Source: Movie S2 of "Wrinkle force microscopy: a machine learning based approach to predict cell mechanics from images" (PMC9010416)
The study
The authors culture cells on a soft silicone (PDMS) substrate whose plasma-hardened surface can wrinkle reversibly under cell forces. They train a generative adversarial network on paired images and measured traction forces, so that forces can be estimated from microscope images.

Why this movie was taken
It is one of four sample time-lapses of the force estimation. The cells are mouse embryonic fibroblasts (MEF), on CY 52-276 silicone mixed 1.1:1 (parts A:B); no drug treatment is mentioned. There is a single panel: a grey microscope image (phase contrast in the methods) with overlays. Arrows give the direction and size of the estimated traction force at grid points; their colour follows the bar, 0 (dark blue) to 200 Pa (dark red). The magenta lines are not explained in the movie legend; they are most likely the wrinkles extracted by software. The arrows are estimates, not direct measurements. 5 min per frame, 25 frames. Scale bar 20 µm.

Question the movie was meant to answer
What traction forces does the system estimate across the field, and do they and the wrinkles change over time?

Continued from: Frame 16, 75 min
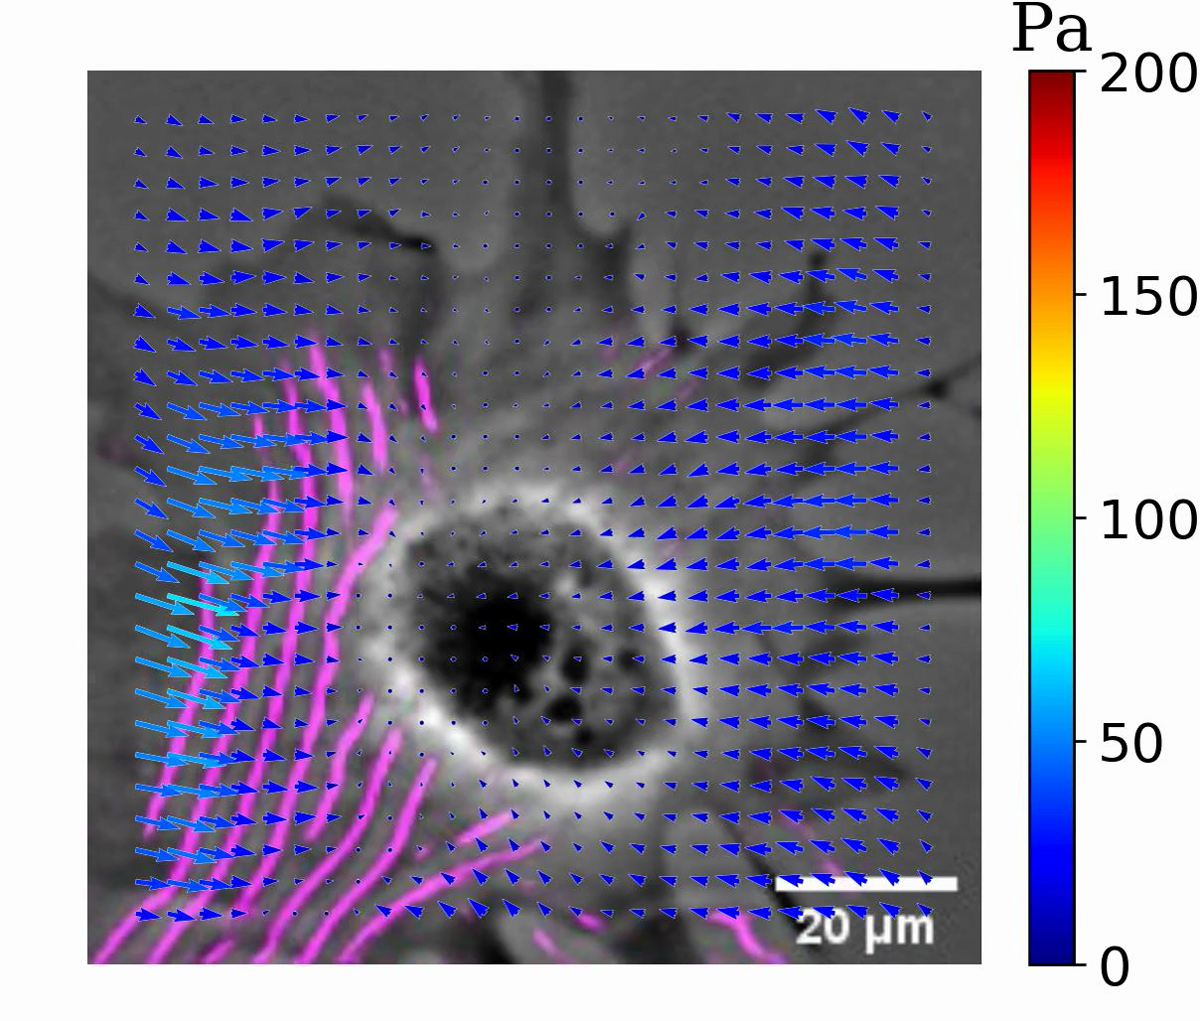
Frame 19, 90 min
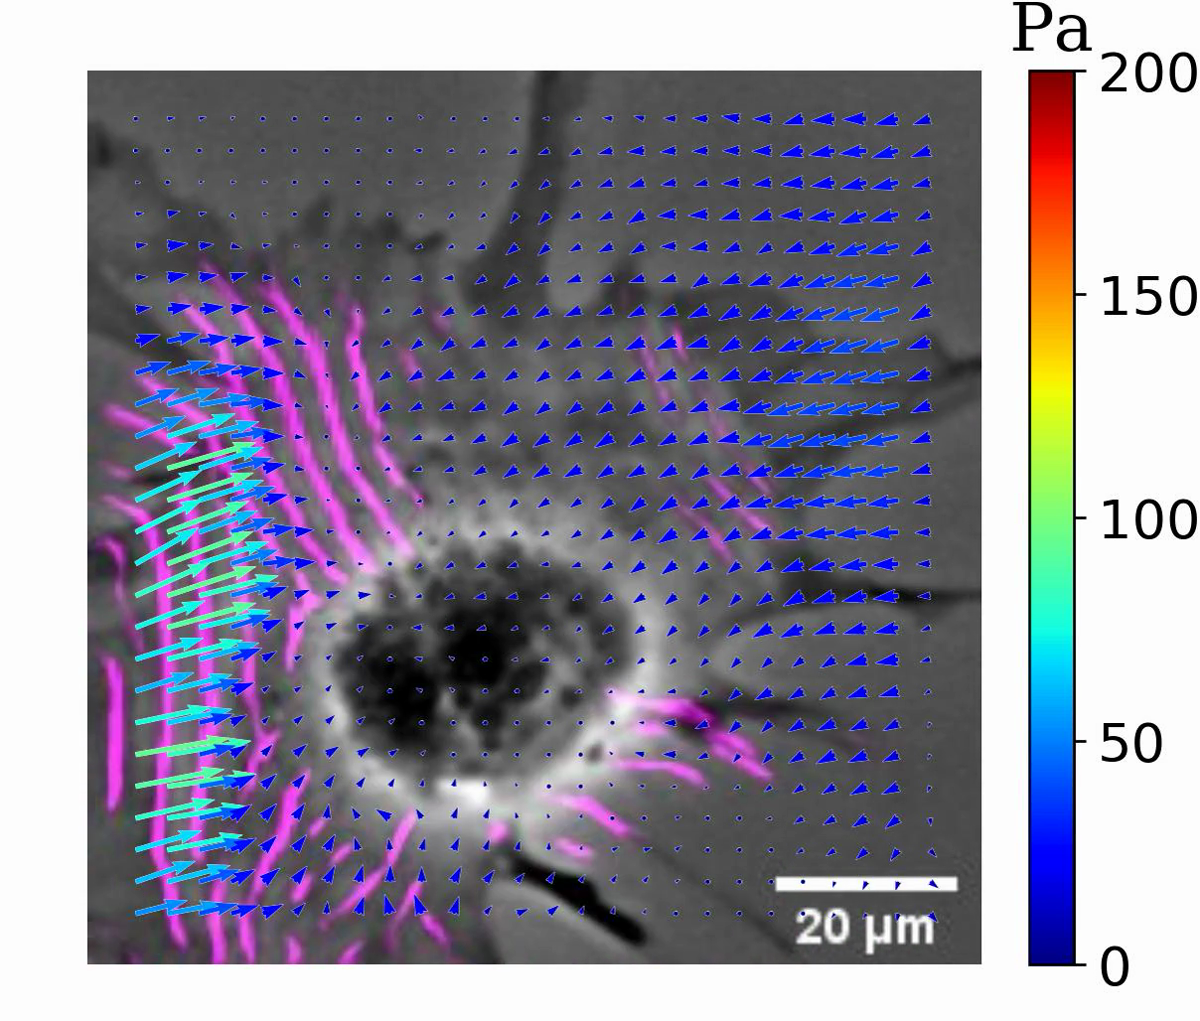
The fibroblast builds a new lamella on its upper leading side, then pulls hard against the substrate there. The possible ruffle seen earlier advances as a dark loop by 80 min, then broadens into a lobed sheet by 85 min, probably driven by actin polymerisation. By 90 min its edge has drawn back about 5 µm and turned ragged as wrinkles cross more of its base. Unlike the striated upper lamella that bore no ridges, this one is probably anchored by adhesions maturing under tension.

Contraction does not build steadily. Estimated leading traction rises to about 80–85 Pa at 80 min, dips to 60–65 Pa at 85 min while the body rounds, then reaches about 90–95 Pa at 90 min. The pull also rotates: the upper ridges slant and the arrows across them tilt, opposed by obliquely inward arrows of 35–45 Pa from the upper trailing side, where faint ridges return.

The lower trailing margin withdraws further, leaving strands over bare silicone. Short marked lines appear beside it with almost no estimated traction; some overlie dark processes or line up with the strands, so the software may be tracing cell edges rather than wrinkles.

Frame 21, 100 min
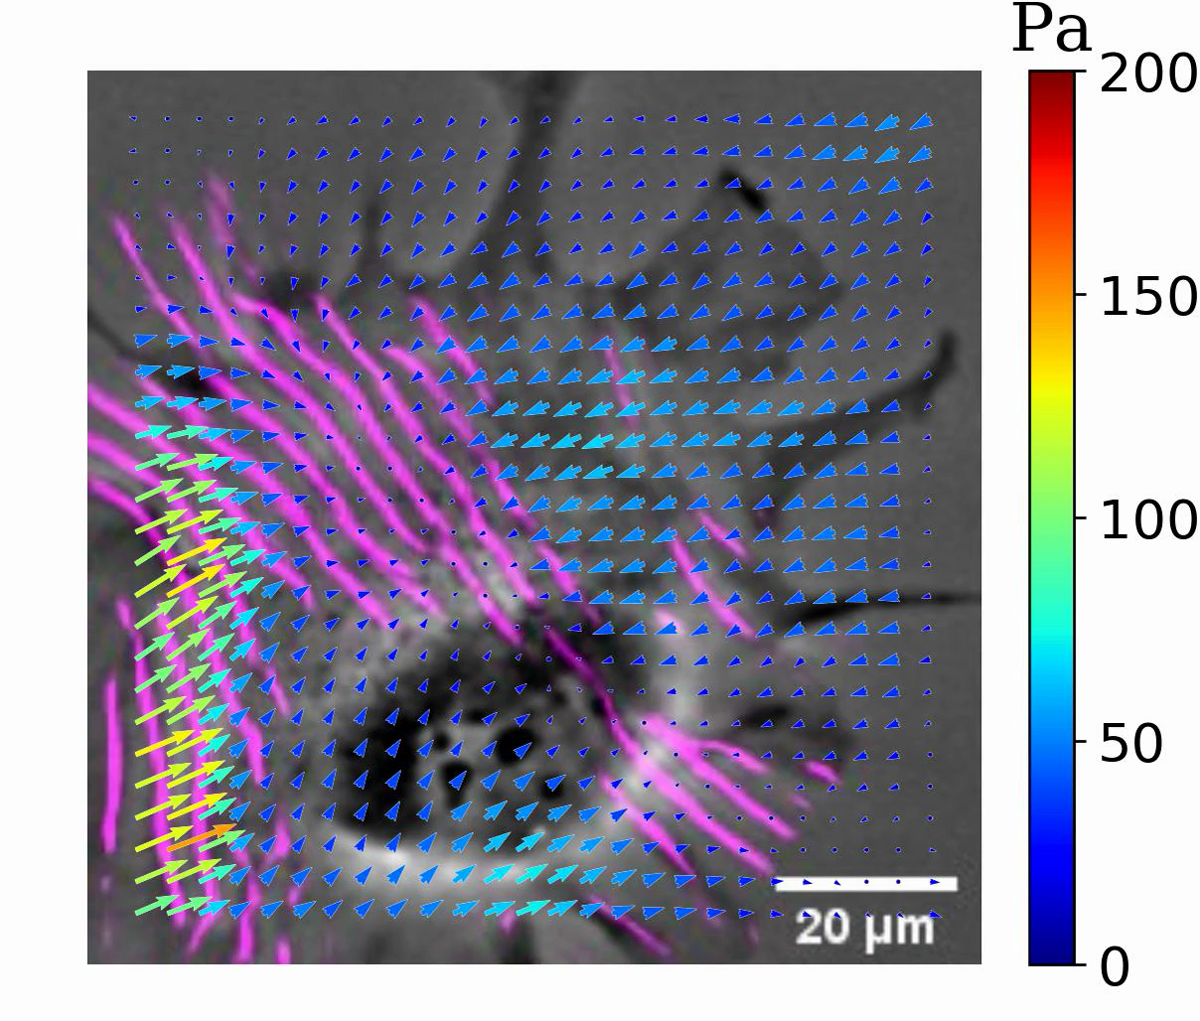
The fibroblast briefly eases its pull, then contracts along a diagonal across its whole width. Estimated leading traction dips to roughly 80 Pa at 95 min, then reaches about 110–130 Pa by 100 min. An isolated arrow of about 150 Pa is the highest yet, though it lies near the field edge. Other pulls strengthen too, to about 50–65 Pa across the upper lamella and, newly, about 60–75 Pa along the body's lower margin, where the estimate was no more than about 25 Pa at 95 min. Those two point toward each other. Between them, ridges multiply and slant through the lamella, and one appears to run beneath the body toward the lower trailing folds, so the cell seems to be squeezing the surface directly under itself. Stress fibres probably now couple adhesions on opposite flanks.

That continuity suggests that at least some of the lower trailing lines are wrinkles, although arrows over the outermost of them stay weak.

The body moves about 7 µm toward the lower margin as the ridges there vanish, and its upper and leading halo fades, suggesting flattening. On the upper trailing side, the cell extends a thin lobe with a dark, possibly ruffling tip, probably by actin polymerisation.

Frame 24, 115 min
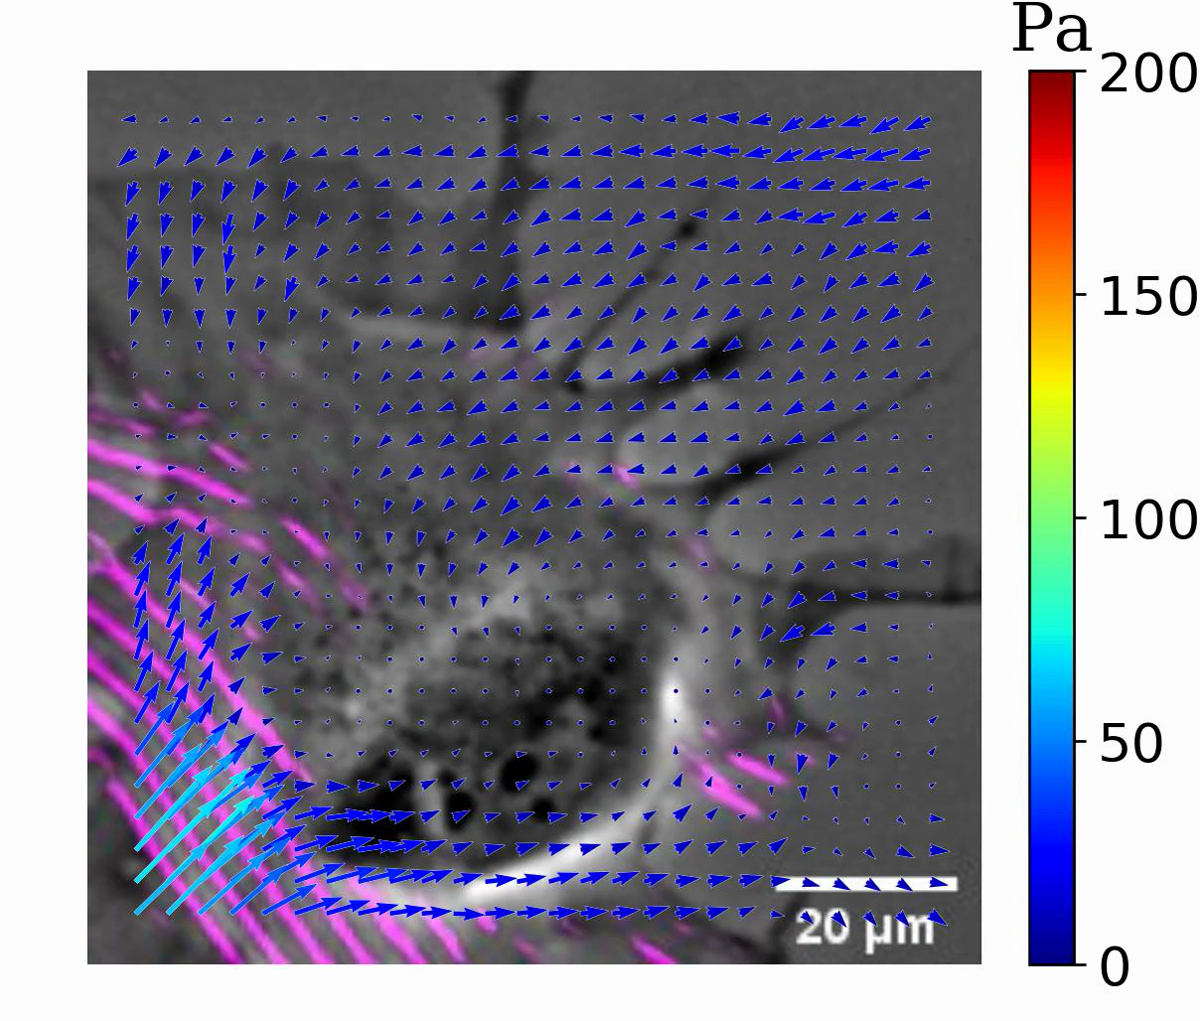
The fibroblast reaches its strongest estimated pull yet, then abruptly loses much of its tension. At 105 min traction at the lower leading corner nears 190–200 Pa, the top of the scale and close to the field edge, while long folds form beside the upper trailing flank under opposing pulls of about 80 Pa. By 110 min those folds are nearly gone and the leading peak is only about 80 Pa, confined to that corner; along the rest of the leading flank the estimate has fallen from about 140 to 40 Pa. Meanwhile, the upper trailing lobe collapses into thin strands. Probably its adhesions failed under load, removing the anchorage that balanced the leading pull; falling myosin activity could contribute.

The upper leading ridges then mostly clear by 115 min, leaving contraction of about 70–75 Pa focused obliquely at the lower leading corner, where a dense stack curls under the body. The body barely moves, but its granular zone spreads upward, suggesting flattening. Beyond it, the cell extends a broad, thin, wrinkle-free sheet, probably a fresh lamella whose adhesions bear little load.

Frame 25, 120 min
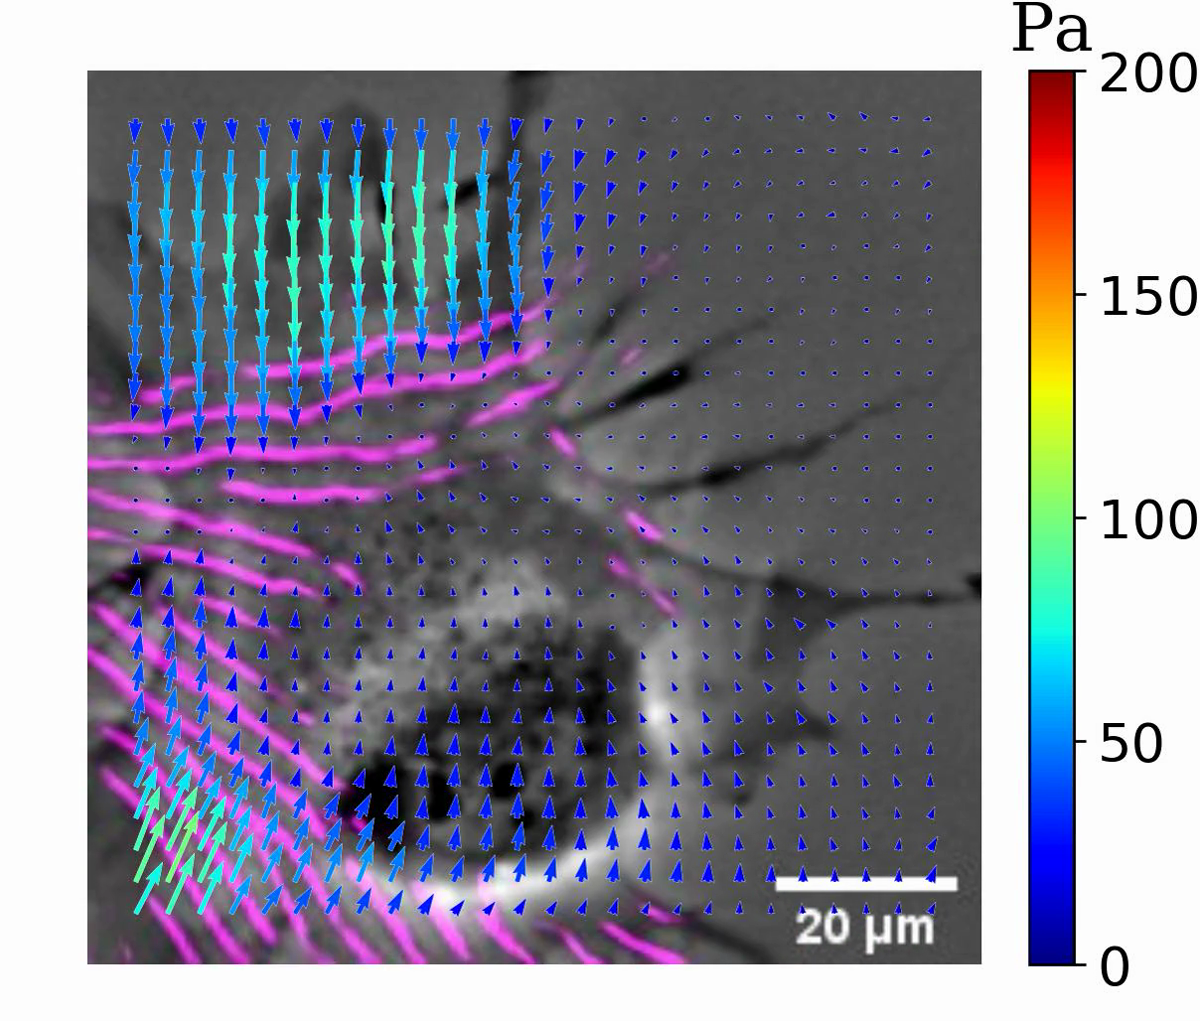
The fibroblast loads its fresh lamella within five minutes, turning contraction onto a new axis. Long, nearly parallel ridges now cross the base of the upper sheet, which was wrinkle-free at 115 min. Estimated traction above them rises from about 20–25 Pa to 80–95 Pa, directed toward the body, against 85–95 Pa from the lower leading corner. Since the body barely moves, the lamella's adhesions have probably engaged and coupled to contractile actomyosin, restoring the counter-anchor lost at 110 min. A neighbour pulling from beyond the field is also possible, and the evenly aligned arrows are too smooth to locate individual adhesions.

The trailing flank is unloaded meanwhile: its lower ridges vanish, traction beside the upper strands falls close to zero, and the thickest strand shortens by several micrometres.

Over two hours, then, the cell's estimated pull rises and collapses repeatedly, with its axis following whichever side holds, rather than settling at a steady value.

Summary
A fibroblast pulls itself along with actomyosin, generally thought to act through stress fibres and integrin adhesions; where it compresses the hardened silicone skin, wrinkles form across the squeeze. At 0 min this cell mainly compresses one flank. It moves toward that flank by 15 min and contracts on both sides by 30 min, as a thin lamella spreads ahead and ridges form at its base. The body then heads for the lower margin. The pull strengthens, with dips, until 55 min, then weakens and realigns across the body by 65–75 min while upper processes retract and the lower margin withdraws. A lamella spreading at 60–65 min raises no wrinkles and retreats. Another, appearing from 75–80 min, becomes wrinkled, and by 100 min the cell contracts diagonally through it. Estimated traction peaks at 105 min, then collapses by 110 min as the upper trailing lobe is lost. By 120 min new ridges cross the base of a fresh sheet and the axis turns again. Changing anchorage probably steers contraction, though adhesions and myosin were not imaged.

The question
Estimated tractions point mostly inward, across the wrinkles, and are usually near zero under much of the body. Both change markedly. The peak is roughly 70 Pa at 0 min, 35–40 Pa at 5 min, 75 Pa at 40 min, 140 Pa at 55 min, 70 Pa at 75 min, 150 Pa at 100 min, nearly 200 Pa at 105 min, 80 Pa at 110 min and 100 Pa at 120 min. Wrinkles turn from a side stack (0 min) to upright (65 min), diagonal (100 min) and crosswise over the upper sheet (120 min). The movie clearly answers whether the estimates change, but only partly shows true force: there is no independent measurement, the highest values lie near the field edge, and the cell extends beyond it.

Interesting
First, tension collapses between 105 and 110 min as the trailing lobe becomes thin strands. An overloaded anchor may have failed, or myosin activity may have dropped first. I am moderately sure the events are linked, but not of their order. Imaging paxillin and myosin every few seconds, or cutting a lobe by laser, would test this.

Second, the wrinkle-free lamella of 65 min retreats, whereas the sheets that appear around 25, 75–80 and 115 min gain ridges at their base within about 5–10 min and are still there when they do. Loading may stabilise protrusions by maturing adhesions, or lamellae that last longer may simply have time to load. With four examples in one cell, and the movie ending as the last one loads, my confidence is low. Vinculin imaging with ROCK inhibition across many cells would test it.

Third, the pull builds and releases irregularly, with low points at about 5–10, 35, 45, 75, 85, 95 and 115 min. Repeated adhesion slippage could drive this, as could RhoA or calcium pulses: adherent mammalian cells generate RhoA contraction pulses (PMC13646499), and high RhoA activity precedes edge retractions (PMC8942371). Mouse embryonic fibroblasts also switch between force states, but over hours (PMC13192779), slower than most changes here. Wrinkles often change too, so I am fairly sure of the fluctuation but not its cause. A RhoA or calcium sensor, faster imaging and independent traction measurements would help.

